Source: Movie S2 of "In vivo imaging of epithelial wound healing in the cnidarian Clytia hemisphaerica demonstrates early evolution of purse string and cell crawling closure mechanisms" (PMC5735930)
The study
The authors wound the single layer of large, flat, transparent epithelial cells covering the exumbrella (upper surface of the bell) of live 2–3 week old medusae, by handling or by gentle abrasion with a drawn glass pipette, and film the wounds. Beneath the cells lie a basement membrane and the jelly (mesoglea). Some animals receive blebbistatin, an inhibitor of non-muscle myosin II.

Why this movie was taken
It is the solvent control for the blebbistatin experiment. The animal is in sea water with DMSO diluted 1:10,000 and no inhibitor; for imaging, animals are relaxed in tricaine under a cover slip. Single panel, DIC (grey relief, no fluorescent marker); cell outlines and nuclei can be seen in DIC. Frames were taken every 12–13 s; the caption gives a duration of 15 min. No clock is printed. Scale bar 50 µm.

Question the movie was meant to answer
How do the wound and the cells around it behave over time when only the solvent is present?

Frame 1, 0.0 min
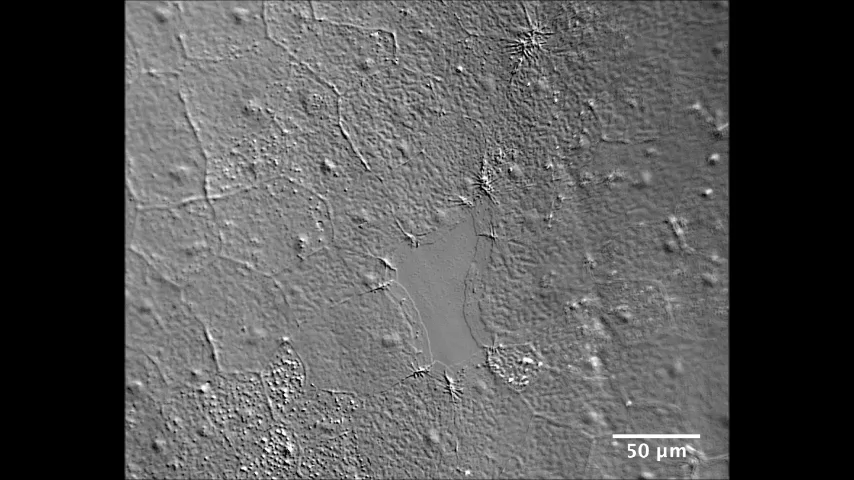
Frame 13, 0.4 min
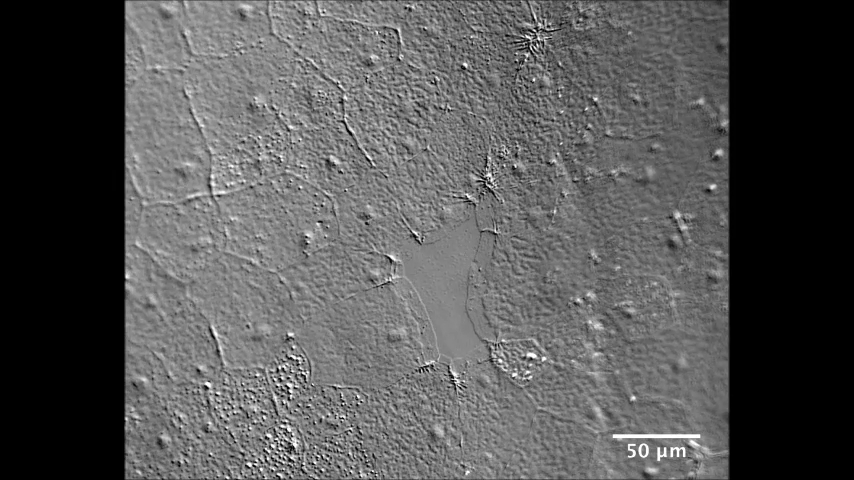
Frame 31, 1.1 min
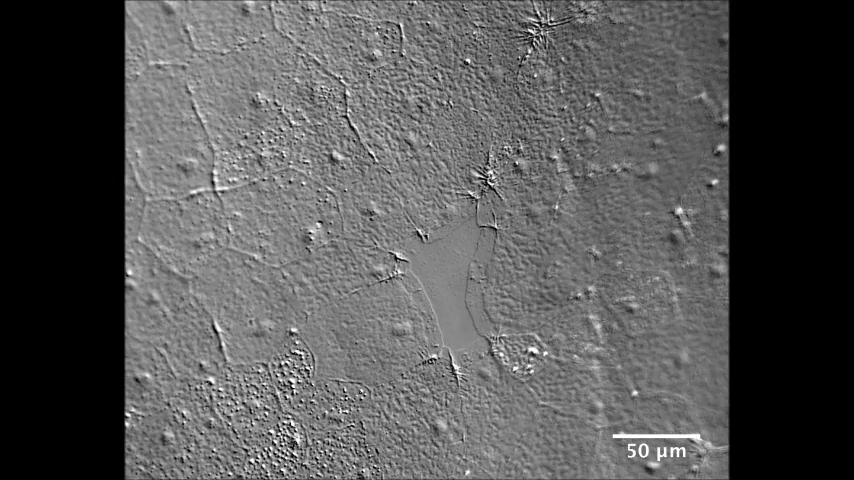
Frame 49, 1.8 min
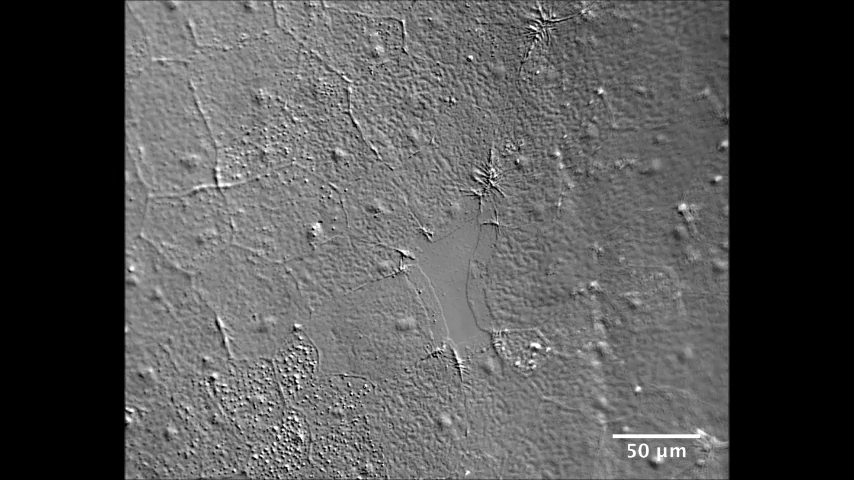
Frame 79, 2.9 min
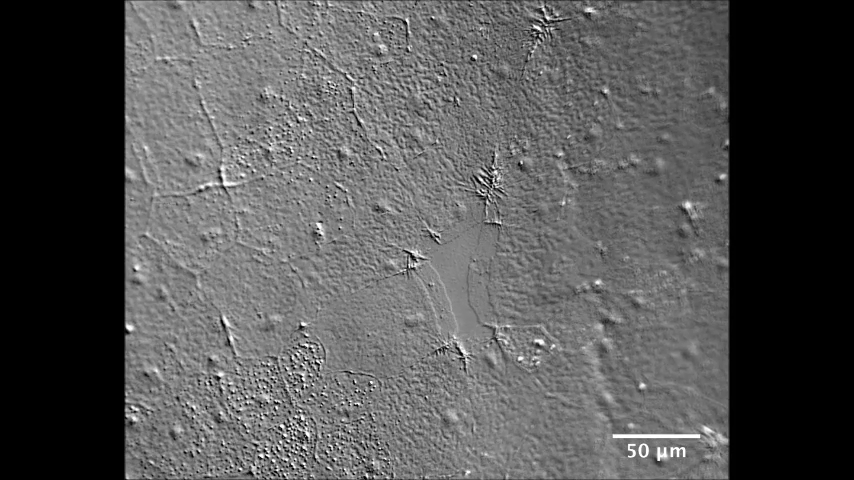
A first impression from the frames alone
A distant intact junction gathers into a cross, then a many-spiked star, in step with wound closure. Frames: at 0.0 min this is an ordinary meeting of borders, though one arm is already somewhat thick. It thickens by 2.9 min, is a compact cross at 4.7 min, grows short spikes from about 8 min and is an irregular knobbly star by 12.5-15.0 min. The border running from it to the next vertex away from the wound also seems to become shorter (roughly 10-15% by eye, uncertain), which focus would not produce. Tissue around it is barely drawn toward the wound, so passive pulling is a weak explanation. Knowledge: later Clytia work reports an ATP-dependent actin rise at cell edges several cells from a wound (PMC10620158). Inference: it may be remote actomyosin contraction at a vertex, or closure of a separate tiny lesion made by the same abrasion. The second would still be of interest, because no open gap is seen there.

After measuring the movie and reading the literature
A distant cell junction puckers into a star
In one wounded jellyfish, one cell junction about 100 µm from the filmed wound, with no visible gap, drew its surroundings inward over 15 minutes and puckered into a spiky star like those left at closed wounds; a tiny tear sealed before filming is likelier than a remote response, but neither was tested.

What is missing comes first: nothing was filmed before frame 1, no marker shows actin or membrane, and no unwounded mounted animal was filmed. The cause is therefore untested, and the case is one junction in one animal.

The star is real. In all 68 unique images a four-way junction about 106 µm from the wound passes from a crossing with slightly raised arms, through a compact cross at 5-6 min, to a knobbly star. Two ordinary vertices lose contrast while it gains, so focus is not the explanation.

It also gathers. All 15 of 15 tracked points close by move toward it, by a median 1.6 µm, and 14 of 14 still do when the innermost zone is left out. Shrinkage is 7.6% within 60 px, 3.5% within 85 px and 1.7% within 110 px, so it is local. Of 143 overlapping control centres, two match the star in inward motion, two in shrinkage and none in both. Shortening is uneven: 15% toward one nucleus, 7% along the border leading away, but only 2% toward two lower landmarks. The reader's 10-15% for that border was too high.

"In step with wound closure" is only half right. The arms brighten mostly while the gap closes, but about two thirds or more of the gathering follows closure.

I favour a second tiny tear that sealed before filming. Handling often separates cells, and puckering follows sealing. Fig. 7h shows a very similar star at a closed small wound, and Fig. 7e several bright actin sites in one field. Against it, none of 68 frames shows a gap at a resolution of about 5 µm, published micro-wounds contract in minutes, and tracking does not show the other star in the field relaxing as an older lesion should.

The alternative is remote contraction of an intact junction. Actin does rise at cell edges 3-4 cells from small wounds and spreads behind large ones, but the passages I read describe no single contracting vertex, and the source states that no contraction was ever seen behind marginal cells. None of five other movies repeats it in sampled frames. In blebbistatin one thick border bar stays spikeless, which is a single unmatched site.

The nearest known result is the source's own Fig. 7h. What remains new is a slow star at a distant junction with no gap seen. Filming from before wounding with a membrane dye would decide.

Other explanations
1. Remote contraction of a truly intact junction, set off by the main wound (about 27%). FOR: no gap in 68 frames; actin rises at edges of submarginal cells 3-4 cells from small wounds (PMC10620158) and spreads over rows behind large wounds (PMC13329811). AGAINST: source says no contraction was ever seen behind marginal cells; the reported actin is along edges of many cells, not at one vertex; 1 site here, 0 of 5 other movies. A causal link to the wound is untested.
2. Passive buckling by compression or bell shape (about 10%). FOR: large drift, changing relief, several thick borders; uneven shortening. AGAINST: motion centres on the star and fades with radius.
3. Focus or contrast artefact (about 3%). FOR: focus visibly changes. AGAINST: two ordinary vertices fade while the star strengthens, and tracked lengths shorten.
4. Pull by the main wound: contradicted, 15 of 15 nearby points move toward the star, wound side included.

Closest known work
Nearest: PMC5735930 (opened, source): star-like contraction after a small wound closes (Fig. 7h), as here; differs in that a gap was seen first. PMC13329811 (opened, passages): Clytia micro-wounds close and contract into actin-rich knots within minutes, sometimes with a firework pattern of actin puncta; also an actin wave in submarginal cells. PMC10620158 (opened, passages): ATP-dependent actin at submarginal edges 3-4 cells from wounds, in fixed tissue. Abstract openings only: PMC4309897, PMC3994776. Left as new: one live record of a junction two to three cells from a wound, without a visible gap, gathering slowly into a star.

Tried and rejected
Automatic gap area under-segmented the wound at every threshold, so it is not reported as an area. A first strain null had lost tracks near the wound (to -53%) and was replaced by median lengths and ring-corrected motion. Inward vectors up to 10 px may be granule motion or template slip; medians are used. The idea that the upper-right star is an older lesion relaxing was not supported by tracking. The puckered site in the hydroxyurea movie is an already formed granular seam entering from the edge, not a repeat.

